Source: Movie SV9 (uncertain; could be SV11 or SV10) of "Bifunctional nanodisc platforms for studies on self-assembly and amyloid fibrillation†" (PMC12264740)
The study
The authors test how lipid nanodiscs (DMPC:DMPG 4:1) held by a polymer belt (PMA) or a peptide belt (4F) affect the assembly of human amylin (hIAPP), a 37-residue peptide hormone, using fluorescence, NMR, simulations and high-speed atomic force microscopy (HS-AFM).

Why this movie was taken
Aged hIAPP fibrils were incubated with or without nanodiscs for about 24 hours, precipitated, resuspended and deposited on mica; 5 µM hIAPP monomer was added for imaging. This is a cell-free sample in a single panel. There is no fluorescent marker: the colour scale is the HS-AFM signal, normally height (brighter is taller). The printed clock runs from 0 to 750 s; whether 0 s is the moment of monomer addition is not stated. Scale bar 500 nm.

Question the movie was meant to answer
What happens to the material on the mica over time in the presence of hIAPP monomer?

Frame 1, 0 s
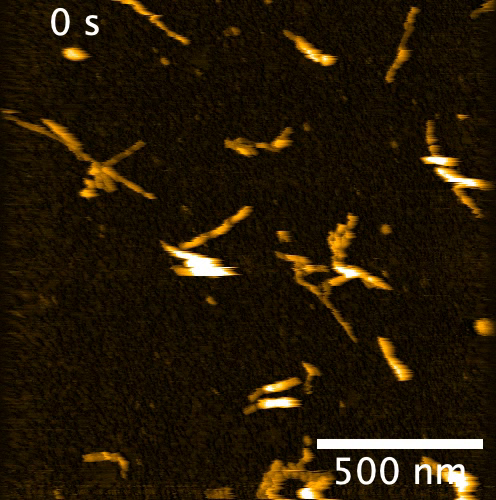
Human amylin (hIAPP), the hormone that pancreatic β-cells co-secrete with insulin, forms amyloid deposits in the islets of most people with type 2 diabetes. In its fibrils, known from other work, peptides stack as β-strands running across the long axis, so each fibril end exposes a template on which a soluble monomer can dock and refold. Fibril sides can also catalyse new nuclei. Here aged fibrils lie on mica with 5 µM monomer, and the experiment asks whether they still act as seeds: whether ends extend, sides branch, or material dissolves or detaches.

At clock 0 s the sample consists of short, separate seeds, mostly about 100–300 nm long, with wide bare mica between them and many free ends. Some are thin single fibrils; others cross or cluster. Two neighbouring rods step from a low, thin end to a taller body, suggesting filaments bundled along only part of their length. The tallest clumps are probably stacked fibrils, though their streaked edges make their widths unreliable. Scattered round particles could be oligomers or small fragments, or lipid material if this is a nanodisc sample. One frame cannot show growth, and thin extensions could predate imaging, so these positions serve as the baseline.

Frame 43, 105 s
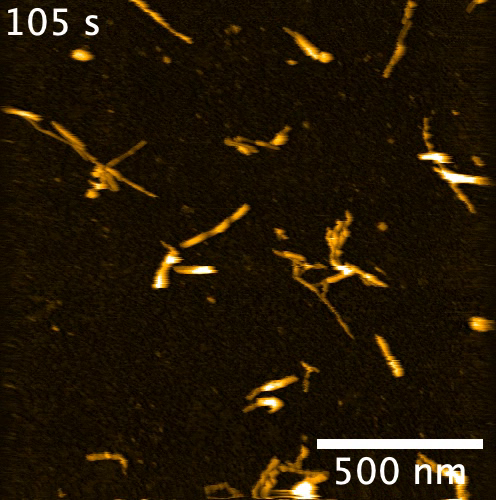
The seeds show no clear elongation over these 105 s. After allowing for drift, the exposed tips of the thin fibrils and the arms of the crossed cluster stay within about 10–20 nm of their starting positions. Any monomer docking is either too slow to resolve or offset by loss.

The packing between fibrils changes instead. The tall clump beside the long oblique rod holds its shape to 30 s. By 60 s it has opened into two short rods at an angle, supporting the idea that it was a stack. A loosely held rod probably swung down onto the mica or some material left. A scan disturbance near 45 s coincides and outlines look finer afterwards, so tip force or a tip change may have contributed.

Around then, the outer end of the upper-left fibril becomes taller along roughly 100 nm and stays so, perhaps because a fragment landed or a strand shifted. After 75 s, the lower paired rod becomes shorter and hooked, suggesting a weakly attached end bent or broke rather than dissolved.

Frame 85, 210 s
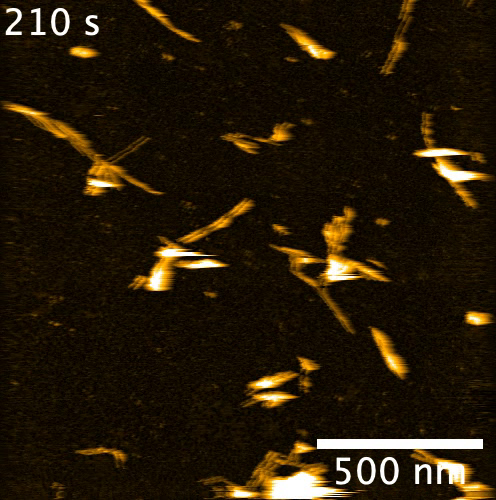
One hIAPP seed end may be starting to grow. The crossed cluster's lower-right arm ends about 15–20 nm farther out at 180–210 s than at 105 s, although its upper-right arm and the thin fibril below the branched cluster show no comparable advance. Part of this could be tip breadth, so it must persist in sharper scans to count. Bare mica gains no new fibrils.

Fibrils look thinner around 135–165 s, then broader and split into parallel strands from 180 s. Because well-separated fibrils double together, an altered or double AFM tip explains this better than simultaneous lateral growth.

Two local changes are more convincing. By 150 s a small piece appears beside the foot of the tall rod and persists, perhaps a landed fragment or displaced strand. At the lower edge, a small tall clump spreads by 195–210 s over strands still distinct at 165 s, so loose fibrils have probably piled up or lifted there.

The lower paired rod regains a long straight edge from 135 s while its hook remains visible beneath, so a flexible or partly detached strand is likelier than simple breakage.

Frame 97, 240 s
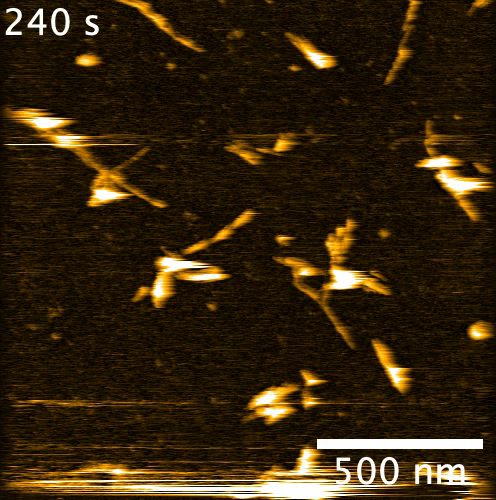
The hIAPP deposit is changing locally while most seed ends stand still. The crossed cluster's lower-right arm now ends roughly 20–30 nm beyond its 105 s position, after drift, and its outline is single again, so tip doubling no longer explains the advance. Its upper-right arm and the thin fibril below the branched cluster keep their lengths. Growth at one end or capture of a fragment could do this.

Two pieces gain height. The short chain of particles above the lower-edge aggregate becomes a tall compact block by 225 s, and at 240 s a tall piece sits on the foot of the T-shaped fibril beside the lower cluster. Both appear within a single scan, which favours fragments landing or lifting over monomer addition, and the second needs to persist to count.

The parallel strands seen at 210 and 225 s merge back into single fibrils by 240 s, all across the field at once. That supports the double-tip explanation and argues against lateral growth, since real strands would not be lost from separate seeds together.

The outer part of the upper-left fibril looks taller and streaked, but scan disturbances cross it. Similar streaks hide the clump and small curved fibril at the lower edge, so their fate cannot be judged.

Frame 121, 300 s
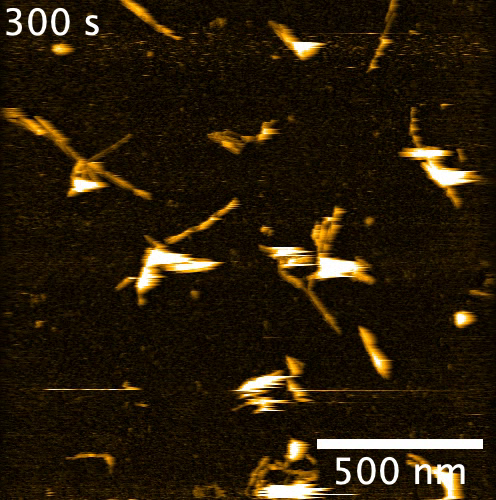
One hIAPP end has advanced while its neighbours have not. The crossed cluster's lower-right arm reaches about 30 nm farther than at 105 s, and does so at 270 s with a sharp tip and single outlines. Its upper-right arm and the thin fibril below the branched cluster keep their tips. The gain came over several scans, at about 0.2 nm/s, which suits peptide addition: a bulk estimate for recombinant hIAPP (PMC8591229) implies about 2.5 peptides per second per end at 5 µM. However, the outermost part is taller than the shaft, so a fragment joining end to end or sliding along the arm is possible.

Material also gathers elsewhere. The branched cluster's core grows from two tall strands at 270 s to one broad tall wedge at 285–300 s. The tall block above the lower-edge aggregate and the piece on the T-shaped fibril's foot persist. Two small pieces appear left of the lower cluster at 300 s on mica that was clear, but a scan line crosses one. The lower-edge material reappears from 255 s, so it had not detached.

The upper-left fibril's extra height flickers and is gone by 285 s, leaving a sideways step, probably between staggered filaments. The branched cluster's leftward arm becomes streaked only at 300 s; it may be lifted or poorly tracked.

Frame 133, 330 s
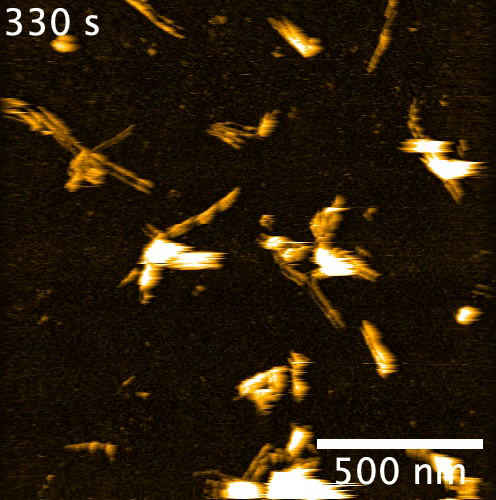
The hIAPP deposit is gaining pieces while its seeds neither elongate nor dissolve detectably over these 30 s. The two small pieces left of the lower cluster persist at 315 and 330 s, each roughly 40 nm long, on mica that was clear at 285 s. Within the lower cluster, a strand absent at 285 s crosses the right-hand ends of the paired rods by 315 s and stays. Both changes favour fragments landing or shifting, since each is already tens of nanometres long when first resolved. The crossed cluster's lower-right arm holds the length it had reached by 300 s, and the thin fibril below the branched cluster is unchanged.

At the crossed cluster's junction, the tall foot shrinks to a narrow high ridge below fanned strands by 315 s, then lies as a low tangle at 330 s. Because other clumps stay tall or look broader, a raised fibril probably settled onto the mica or left, perhaps nudged by the tip; fibril breakdown would not be needed.

The branched cluster's leftward arm returns to discrete pieces by 315 s, so its streaking was transient. At 330 s separate fibrils double together again, pointing to the tip rather than lateral growth. Drift brings much of the extra lower-edge material into view.

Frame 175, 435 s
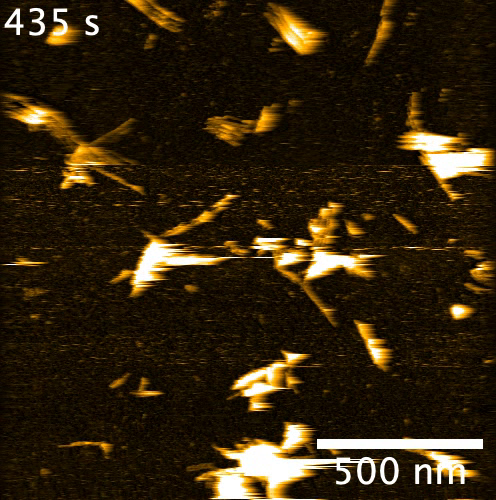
The material on the mica keeps gaining pieces and height, and its newest pieces may be lengthening. By 345 s a short rod lies on previously clear mica beside the central branched cluster. It measures about 55 nm at 360 s and 65–75 nm at 405–435 s, while a nearby round particle keeps its width. The oblique piece left of the lower cluster perhaps gains about 10 nm. Both had landed or nucleated below what one scan resolves; slow end growth from monomer is plausible, but changing tip breadth limits confidence. The thin fibril below the central branched cluster still does not extend.

Another small piece settles nearer the branched cluster by 390 s. A short rod appears in the gap between the fan-shaped bundle and the branched cluster from 420 s.

At the lower edge, low fibrils still distinct at 345 s are overlain by tall material by 360–375 s, which remains. Drift cannot explain that change. Fragments may have piled on, or fibrils may have lifted.

The upper-left fibril's tall segment returns from 375 s and lasts 60 s, so my dismissal of deposition there was premature. The crossed cluster's extra arm at 435 s coincides with scan noise and doubled fibrils elsewhere, so I would not count it as growth.

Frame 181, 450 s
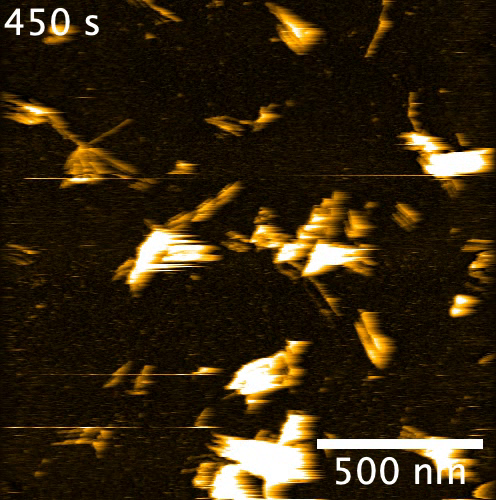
The hIAPP fibrils still show no resolvable end growth over these 15 s: the thin fibril below the branched cluster keeps its length within drift. Loose material is probably still reaching the mica. Short pieces appear on previously clear ground beside the crossed cluster, left of the lower cluster and above the lower-edge aggregate. They are already tens of nanometres long, which favours preformed fragments landing or being pushed there over new nuclei. Each lies close to a scan disturbance, so they need to persist to count.

Most apparent thickening is not monomer addition. Fibrils above the disturbance beside the crossed cluster have become thinner, whereas separate rods below it broaden or double together. A tip altered mid-scan, perhaps by picking up peptide, explains that split, and the lower cluster's filled-in gaps are suspect for the same reason. Where outlines are finer, the crossed cluster's tall foot now appears as a low fan of strands, probably loosely held fibrils that settled or shifted.

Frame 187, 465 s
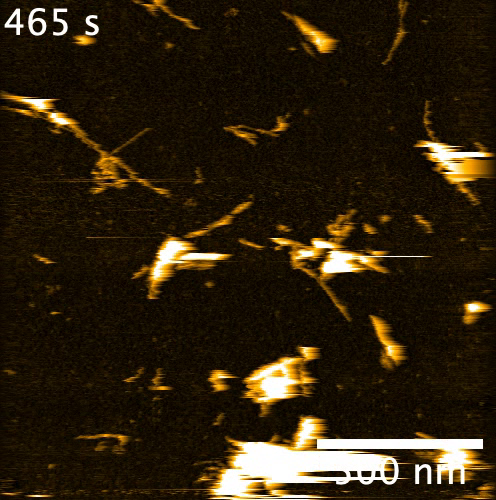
The hIAPP material stays largely fixed, and its real extent is easier to judge because separate fibrils have become single and thin all over the field. Peptide loss would not strip unconnected fibrils at once, so the tip has probably shed what was broadening them. This confirms that the thickening at 450 s was not monomer addition. The lower cluster also regains its internal gaps.

Ends still do not extend resolvably. The crossed cluster's lower-right arm is now one continuous fibril, but it ends about where its broken outer segment ended before, allowing for drift. Its foot is a compact tangle, so the fan of strands I described at 450 s was probably partly tip doubling.

The three suspect pieces remain with the sharper tip: clearly left of the lower cluster, and thinly beside the crossed cluster and above the lower-edge aggregate. That supports real adsorbed or displaced fragments. The lower-edge aggregate stays tall despite the sharper outlines elsewhere, suggesting genuinely piled or raised fibrils, though streaking hides its width.

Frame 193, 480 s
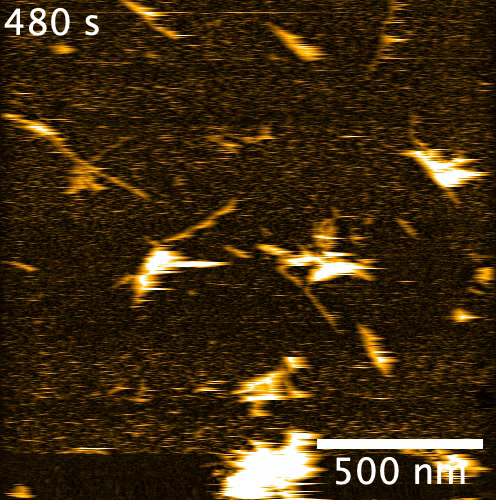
The hIAPP fibrils still hold their length: the thin one below the central branched cluster and the crossed cluster's lower-right arm end where drift predicts, so monomer docking stays unresolved. Loss is harder to judge, because line noise now covers all but a strip at the lower edge. Its abrupt boundary suggests changed tip tracking, which can erase low strands without any peptide dissolving.

The lower cluster's core looks less tall and more open, and the lower-edge aggregate loses its wide, streaked extension. Some loose fibrils may have settled or left, but the extension was probably largely poor tracking over tall material. The fragment left of the lower cluster shrinks from a distinct piece to faint streaks, so it may have detached or been pushed away. I called it clearly real at 465 s, but lasting attachment is now doubtful. The piece beside the crossed cluster is barely above the noise, and the one above the lower-edge aggregate cannot be followed.

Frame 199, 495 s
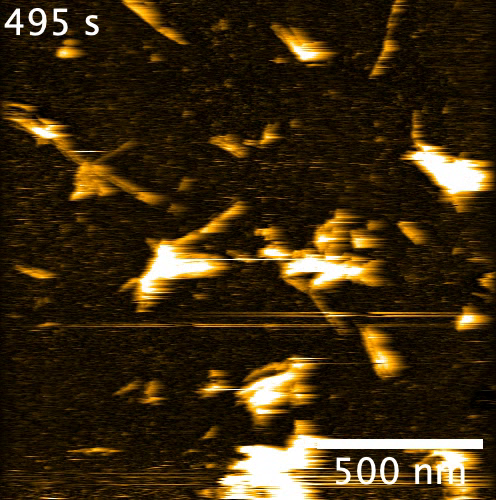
The hIAPP fragments doubted at 480 s are still on the mica: the pieces beside the crossed cluster, left of the lower cluster and above the lower-edge aggregate all reappear at their earlier sites once the line noise clears. My suggestion that the piece left of the lower cluster had detached or been pushed away was therefore wrong; poor tracking had hidden it. Their return favours stable attachment, though not growth from new nuclei.

The seeds have not thickened by adding monomer. Widely separated fibrils broaden together and the lower cluster's gaps fill, as they did at 450 s, so the tip has probably become blunt or doubled again. After drift, the thin fibril below the branched cluster shows no clear extension, although scan lines cross its tip.

Many low specks now dot the mica. They could be small oligomers, fragments or, if present, lipid, but noise would have hidden them at 480 s, so they cannot be called new arrivals.

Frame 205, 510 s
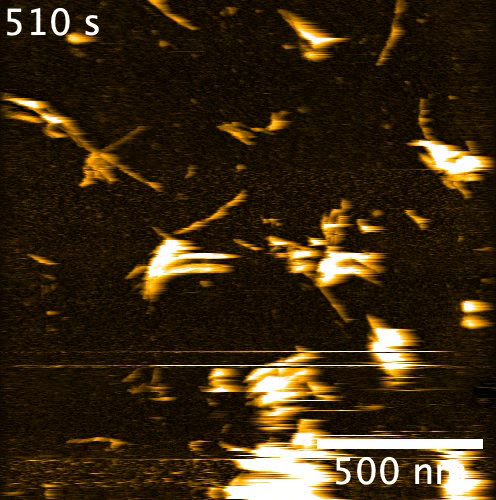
The hIAPP seeds show no monomer-driven growth over these 15 s. The thin fibril below the central branched cluster keeps its length after drift, and isolated fibrils, including the crossed cluster's arms, narrow together, so the breadth at 495 s was mainly a tip effect.

With finer outlines, the assemblies look like loose bundles rather than solid aggregates. The tall wedge beside the oblique rod separates into two parallel strands, the branched cluster opens into pieces, and the upper-left fibril shows a forked outer end. These strands were probably already present, although the neat pairs and a doubled particle near the right edge could still include tip echoes.

The rod below the thin fibril becomes taller and wider while its upper end stays narrow. A loosely anchored segment may be lifting, but scan disturbances and streaking there make poor tracking equally plausible. A small compact piece now lies on clear mica beyond the oblique rod's outer end, probably newly adsorbed, but it must persist to count. The piece left of the lower cluster persists, supporting stable attachment. Several low specks also return, smaller, so at least some are probably adsorbed particles.

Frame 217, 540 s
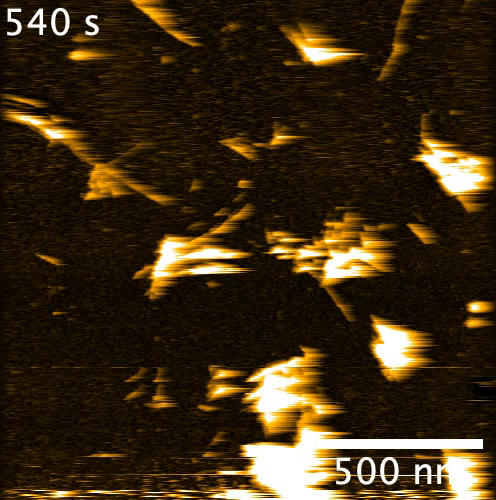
The hIAPP fibrils still do not elongate resolvably: the thin fibril below the central branched cluster keeps its length after drift. Most apparent remodelling follows the tip again. The particle near the right edge is single at 525 s and double at 540 s, just as the wedge beside the oblique rod merges and re-splits and the fragments left of the lower cluster double. I read the wedge's two strands at 510 s as probably pre-existing, but at least part of that split now looks like a tip echo. The filling around the branched cluster's upward arm is suspect too.

The rod below the thin fibril behaves differently, staying tall and broad through both scans, without the strong disturbance lines of 510 s. This favours a raised segment or captured material, although tip effects obscure its width.

The short rod left of the branched cluster, clear at 525 s, is barely discernible at 540 s; it may have detached or been missed.

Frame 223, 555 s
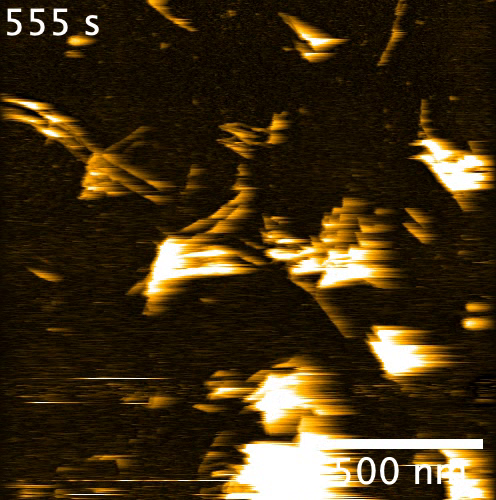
The hIAPP fibrils show no convincing growth over these 15 s, because tip doubling has now spread across the field. The upper-left fibril, the crossed cluster's arms, the small fragments above the clusters and the isolated rod beside the central branched cluster all split into parallel pairs. A particle near the top-left gains a partner about 40–50 nm away. Unconnected fibrils would not add strands together at similar spacings.

The thin fibril below the central branched cluster looks longer and wider, but the field is also stretched along the slow scan axis, so this is not evidence of monomer addition. Low strands bridge the central branched cluster and the fan-shaped bundle beside it. One lies where the short rod was clear at 525 s, so that rod had probably been missed at 540 s rather than lost, and its parallel partner is likely an echo.

The rod below the thin fibril stays tall, still consistent with a raised segment or captured material. The fragments left of the lower cluster fade to a smear among scan disturbances, which earlier hid and then restored them, so loss cannot be inferred.

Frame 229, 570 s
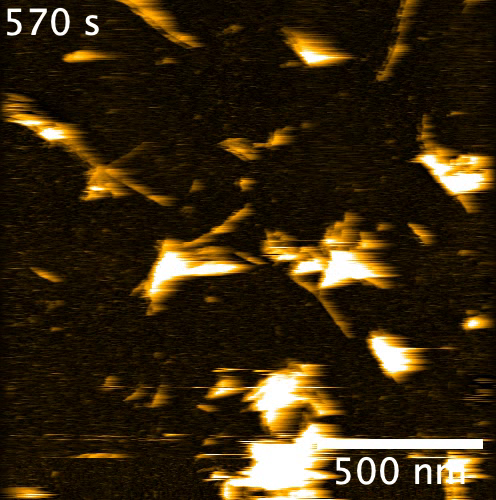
The hIAPP seeds remain static, and nearly all of the extra strands at 555 s were tip echoes. Unconnected objects return to single outlines together: the upper-left fibril, the crossed cluster's arms, the rod beside the central branched cluster, and the particles near the top-left and right edges. The thin fibril below the central branched cluster is narrower, but its tip has not advanced, so monomer docking stays unresolved.

One narrow, low strand still lies between the fan-shaped bundle and the branched cluster. It matches the short rod first seen there before the doubling, so it is a separate adsorbed fragment rather than a fibril splayed from the bundle. The bundle's upward arm now ends short of a separate particle, the piece first seen there at 510 s, so it had only appeared joined to it.

The rod below the thin fibril loses width but stays tall, consistent with a raised segment or captured material. Distinct fragments reappear left of the lower cluster, supporting stable attachment. The cluster itself shows a gap bordered by a curved strand, probably looser packing exposed by the sharper tip.

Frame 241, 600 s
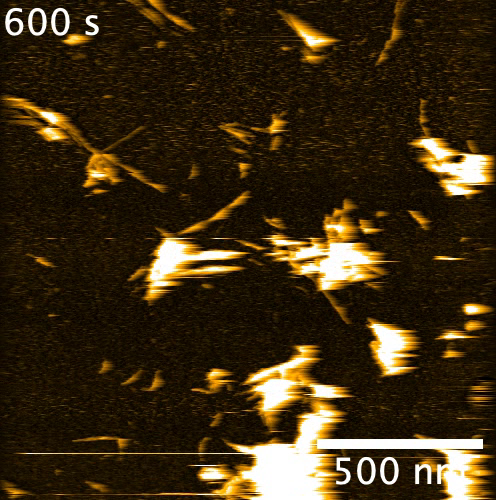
The hIAPP seeds still do not extend. The thin fibril below the central branched cluster keeps its free end where drift predicts, and the crossed cluster's arms and the oblique rod narrow without changing length. The thin fibril looks shorter only because tall material now covers its base.

That cover is probably a tip echo, not peptide piling on. By 600 s the right-edge particle, the upper-left fibril's tall spot, the wedge beside the oblique rod and the fan-shaped bundle's horizontal arm all gain a copy about 50 nm away in the same direction. Low fibrils stay single and sharp, as expected if a second, recessed apex touches only taller objects. The extra lobe on the rod below the thin fibril is suspect for the same reason.

The short rod between the fan-shaped bundle and the branched cluster, the compact piece beyond the oblique rod and the fragments left of the lower cluster persist, supporting stable attachment. A small streaked piece appears near the right-edge particle, also doubled; it may be a fragment that landed, but must persist to count.

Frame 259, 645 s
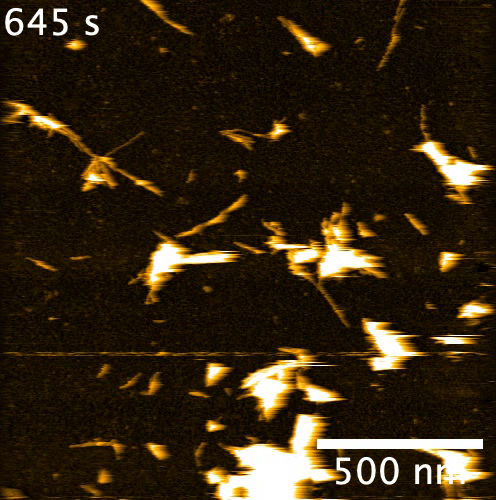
The hIAPP deposit is gaining separate pieces while its seeds still do not elongate. A compact piece, tens of nanometres across, appears by 615 s beyond the right end of the low rod near the lower-left edge and stays. Another replaces the thin streak to the right of the central branched cluster and is compact by 630–645 s. The piece beside the right-edge particle also persists, so it now counts as probably landed. All are tall and well formed when first resolved, which favours adsorbed fragments or clumps, perhaps moved by the tip. A smaller tall piece left of the lower-edge aggregate appears only at 645 s and must persist.

Existing fibrils collect material too. The right end of the small curved fibril near the top becomes tall at 630 s and stays so at 645 s, when a tall spot also appears on the crossed cluster's lower-right arm; the upper-right arm and the curved fibril's left part stay low, so the tip does not explain either.

The copies seen at 600 s fade unevenly and are gone by 645 s from the wedge, the upper-left fibril and the fan-shaped bundle's horizontal arm, confirming tip echoes. The thin fibril's base is uncovered again, so its greater visible length is not growth: its tip stays where drift predicts.

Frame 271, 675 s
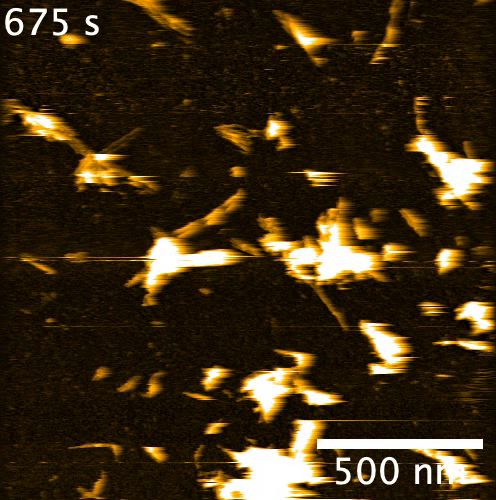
The hIAPP deposit is still gaining separate pieces, while its seeds show no resolvable elongation. Just right of the central branched cluster, a brief streak at 660 s becomes a compact piece, tens of nanometres across, at 675 s. A loosely held fragment has probably landed and settled there, as it appears already large rather than growing from a nucleus. A second, streaked piece on bare mica above this cluster may be another arrival still moving under the tip, and must persist. Near the right edge, a streak resolves by 660 s into a sloping rod that remains, so a preformed fibril probably became better anchored or tracked.

The crossed cluster is also collecting material. The tall spot on its lower-right arm lasts through 660 s, and at 675 s streaked tall material lies across the arm and the junction. Part of the breadth at 675 s is a temporary tip change, because the upper fibrils and the oblique rod broaden together while low strands further down stay narrow, but the spot itself was already there in the sharp scan at 660 s. The thin fibril below the branched cluster keeps its tip where drift predicts.

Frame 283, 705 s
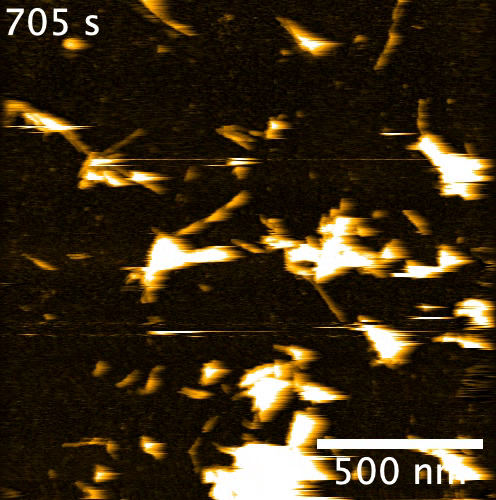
The hIAPP deposit is exchanging loosely held pieces while its seeds still do not elongate. The streaked piece above the central branched cluster stays restless at 690 s and is gone at 705 s, so it never anchored. By then a tall segment roughly 100 nm long links the cluster's right side toward the compact piece nearer the right edge. The same fragment may have been swept there by the tip, but no transit is seen and another could have landed. Its size within one scan favours a preformed fragment over growth from monomer, and it must persist to count as a lasting bridge.

The crossed cluster has captured material as well: tall pieces now lie across its foot and lower-right arm at 690 and 705 s, although the upper fibrils and oblique rod are narrower than at 675 s, so a tip change cannot be the whole cause.

The rod below the thin fibril loses its lower foot, broken into streaks at 690 s and absent at 705 s, suggesting a weakly attached piece detached or was pushed off. The piece that settled beside the branched cluster remains. A scan disturbance meets the thin fibril's tip, so its slightly shorter look is not evidence of dissolution.

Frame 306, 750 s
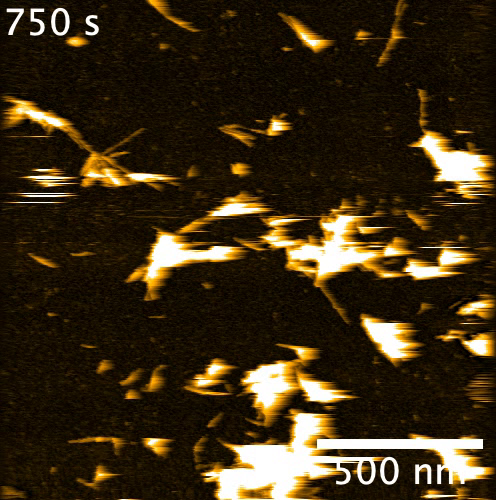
The hIAPP deposit is still rearranging and capturing loose pieces. By 750 s the outer end of the fan-shaped bundle's upward arm becomes tall along roughly 150 nm, though it was thin at 735 s. A fragment probably landed there, or the end lifted; neighbouring thin fibrils stay narrow, so a tip change alone fits poorly. A streaked patch on bare mica left of the crossed cluster may be another loosely held piece.

The crossed cluster keeps its tall material across the foot and lower-right arm, and a short, low strand leaves the junction beneath the upper-right arm from 720 s. It lasts three scans while isolated fibrils stay single, so it is probably a displaced or newly attached filament.

The segment right of the central branched cluster persists, though streaked at 720–735 s, so it is probably captured material. Near the right edge, the sloping rod becomes a hooked strand beside a tall clump by 720 s and stays so, perhaps a displaced fibril.

The thin fibril's tip, clear of the disturbance, has not advanced in 750 s, whereas the crossed cluster's lower-right end still lies about 30 nm beyond its starting place. Ends on the same mica therefore differ; inactive ends or surface hindrance could hold most of them back.

